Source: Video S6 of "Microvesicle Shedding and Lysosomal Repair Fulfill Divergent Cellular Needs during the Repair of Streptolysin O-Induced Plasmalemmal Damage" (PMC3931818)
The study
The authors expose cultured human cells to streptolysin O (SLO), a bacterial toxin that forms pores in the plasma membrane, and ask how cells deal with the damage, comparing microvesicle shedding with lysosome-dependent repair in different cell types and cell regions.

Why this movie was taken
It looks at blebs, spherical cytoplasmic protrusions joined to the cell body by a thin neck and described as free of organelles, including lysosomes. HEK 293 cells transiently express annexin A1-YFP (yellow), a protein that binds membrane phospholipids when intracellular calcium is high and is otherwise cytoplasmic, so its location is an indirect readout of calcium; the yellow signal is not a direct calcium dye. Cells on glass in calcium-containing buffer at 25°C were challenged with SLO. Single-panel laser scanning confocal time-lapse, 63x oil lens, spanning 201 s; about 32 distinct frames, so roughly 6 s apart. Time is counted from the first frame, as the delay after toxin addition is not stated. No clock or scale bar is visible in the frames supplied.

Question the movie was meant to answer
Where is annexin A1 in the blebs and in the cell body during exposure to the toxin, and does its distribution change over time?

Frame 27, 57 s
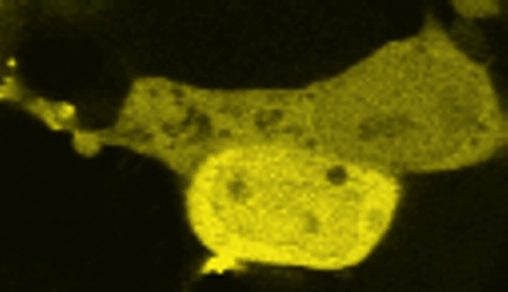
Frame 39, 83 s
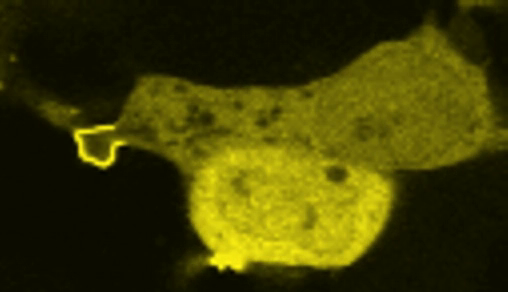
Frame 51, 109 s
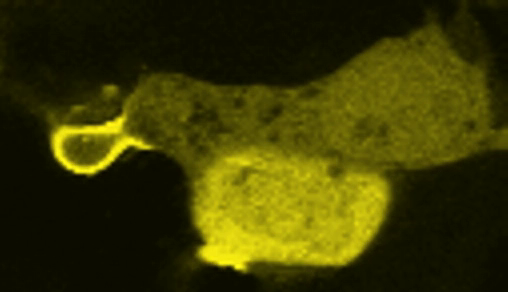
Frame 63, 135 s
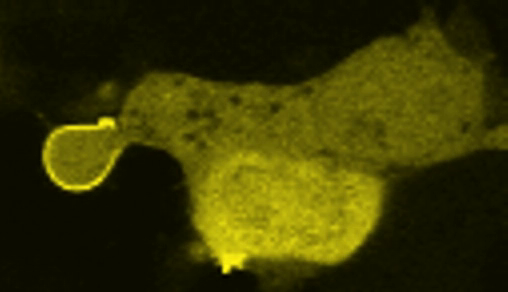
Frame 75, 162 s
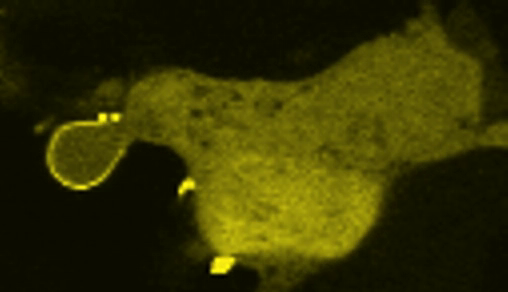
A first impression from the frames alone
A tiny bleb drains annexin A1 from the whole cytoplasm and reverses the nucleus to cytoplasm contrast. Frames: at 0 s the nucleus is no brighter than the cytoplasm. While the bleb is rimmed (83 to 120 s) the cytoplasm dims from the neck outward, and by 96 to 109 s the nucleus is the brighter compartment. After release (125 to 135 s) the cytoplasm brightens again from the neck end. Inference: the bleb membrane is a reversible sink and the nuclear envelope slows exchange. This works as an unplanned photobleaching-like experiment. A bleb could also deplete the body of annexin A1, leaving it less able to respond to its own damage. The high capacity for so small a membrane may imply folded or multilayered bound membrane, or additional binding out of plane.

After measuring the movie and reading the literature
A damaged bleb borrows the cell's repair protein
In the one cell followed, while the membrane of a toxin-damaged bleb was coated with the repair protein annexin A1, the cytoplasm lost about a quarter to 40% of its annexin signal and the nucleus largely kept its own, and the cytoplasm refilled over about 20-30 seconds as the coating came off.

The test that would settle this, a volume measurement of bleb and body, cannot be run: the movie is one optical plane of one cell.

That HEK 293 cell carries a toxin-damaged bleb on a thin neck. Annexin A1-YFP coats the bleb at 83-120 s, fills its interior, then coats it again at about 162-181 s. The first reader saw the cell body pay for the first coating, and the pixels agree.

Relative to the nucleus, cytoplasm next to the neck falls by about 40% and cytoplasm near the nucleus by about 25%. Fall and refill both tend to start at the neck, with lags of one or two frames and some bins out of order. At the border the nucleus/cytoplasm ratio goes from 0.91 at 76 s to 1.22 at 109 s and back to 0.97 by 148 s; at 0 s it was 1.03. A neighbour stays at 0.96-1.04, so bleaching or display does not explain it.

In the plane, bleb and neck gain 434 units while cytoplasm and nucleus lose 545, part of it bleaching. The sums do not close exactly: at 128 s the total is about 18% above expectation. A diffusion model halves the error, with D loosely 8-24 µm²/s. The chief rival is annexin binding to the body's own upper and lower membrane. Some binds beside the neck, but the mid-body edge has no coat and refilling tends to begin nearest the pore, where the rival predicts last release. I put the bleb sink at about 75%.

The nucleus loses only about 5% beyond bleaching and does not regain it. In Video S10, lysing cells likewise keep a filled nucleus while their cytoplasm empties.

Repeats are thin. The second coating clearly drained only the neck region. None of five other movies shows the full effect; most have no comparable bleb, but a coated neurite in S5 and a protrusion in S4 gave no clear drain.

Some wording should be toned down: the cytoplasm is not emptied, the bleb is several micrometres wide, recovery begins while it is still coated, and nothing requires folded membrane. Calcium as trigger and weakened repair are untested.

The paper describes coating and return, says annexin stays cytoplasmic in the body, and in Figure 5 shows only the second coating. I found no mention of depletion in what I read. Diffusive depletion of cytosol by membrane capture is known for PKCα, so this is a new case of a known kind.

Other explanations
1. Annexin binding to the body's own upper and lower membrane as calcium spreads from the neck. For: the coat reaches the body flank at 96-109 s; out-of-plane binding cannot be seen; it would not need the single plane to balance. Against: no coat on the mid-body edge (peak/interior 1.02-1.10); refilling tends to start at the neck, where calcium should fall last, though this rests on one-frame lags. About 15-20% as main cause; likely a minor contributor.
2. Photobleaching: steady (about 0.2%/s), cannot give a dip and recovery in one compartment. Under 2%.
3. Focus or shape change. For: the cell contracts, vesicles shift, single-plane totals are not conserved. Against: nucleus and neighbour show no dip and recovery. About 5%; may explain the far-right edge, where the cell retracts from the ROI.
4. Display or detector artefact: clipping affects the rim, not grey cytoplasm; no dip in the neighbour. Under 2%.
5. Loss through pores to the medium: cannot explain refill. Under 2%.
6. Active import into the nucleus: absolute nuclear signal falls faster during the episode. Rejected.

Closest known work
Nearest opened: PMC5428563 (passages). PKCα moves to the plasma membrane by diffusion after calcium rises, and it cites an earlier report (Schaefer and colleagues) of a transient depletion zone under the membrane. Same: calcium-driven membrane capture depletes nearby cytosol. Left as new: annexin A1, a sink confined to a bleb behind a neck, depletion along about 15 µm of cell body, reversal of nuclear contrast, and refill; seen in one cell.
PMC3931818 (source, opened): same movie, describes only the rim and its loss.
PMC7793866 (not opened): fast diffusion sustains membrane accumulation of PRL-1; related principle.
PMC7817837 (not opened): local calcium rise in expanding blebs; nothing seen on annexin depletion.
From memory, not retrieved: earlier work by the same group on blebbing protecting SLO-treated cells and on annexin reaching the nuclear envelope late. Could not be checked.

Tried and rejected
Tested: bleaching, neighbour control, border contrast, mid-body rim, single-plane mass balance (does not close at 128 s), diffusion fit, rim width. The far-right cytoplasm ROI was dropped because the edge retracts from it. An earlier bright patch in the bleb box at 30-50 s accompanies a fall in near-neck cytoplasm (133 to about 117) but no border reversal at 37 s; it may belong to another process and is not counted. In S5 the soma near the neurite fell 90 to 79 at frames 66-69 with no neurite rim and changing shape; not counted. One fit call failed on a print error and was rerun. In a check the names 'nuc' and 'cyt above' are swapped.

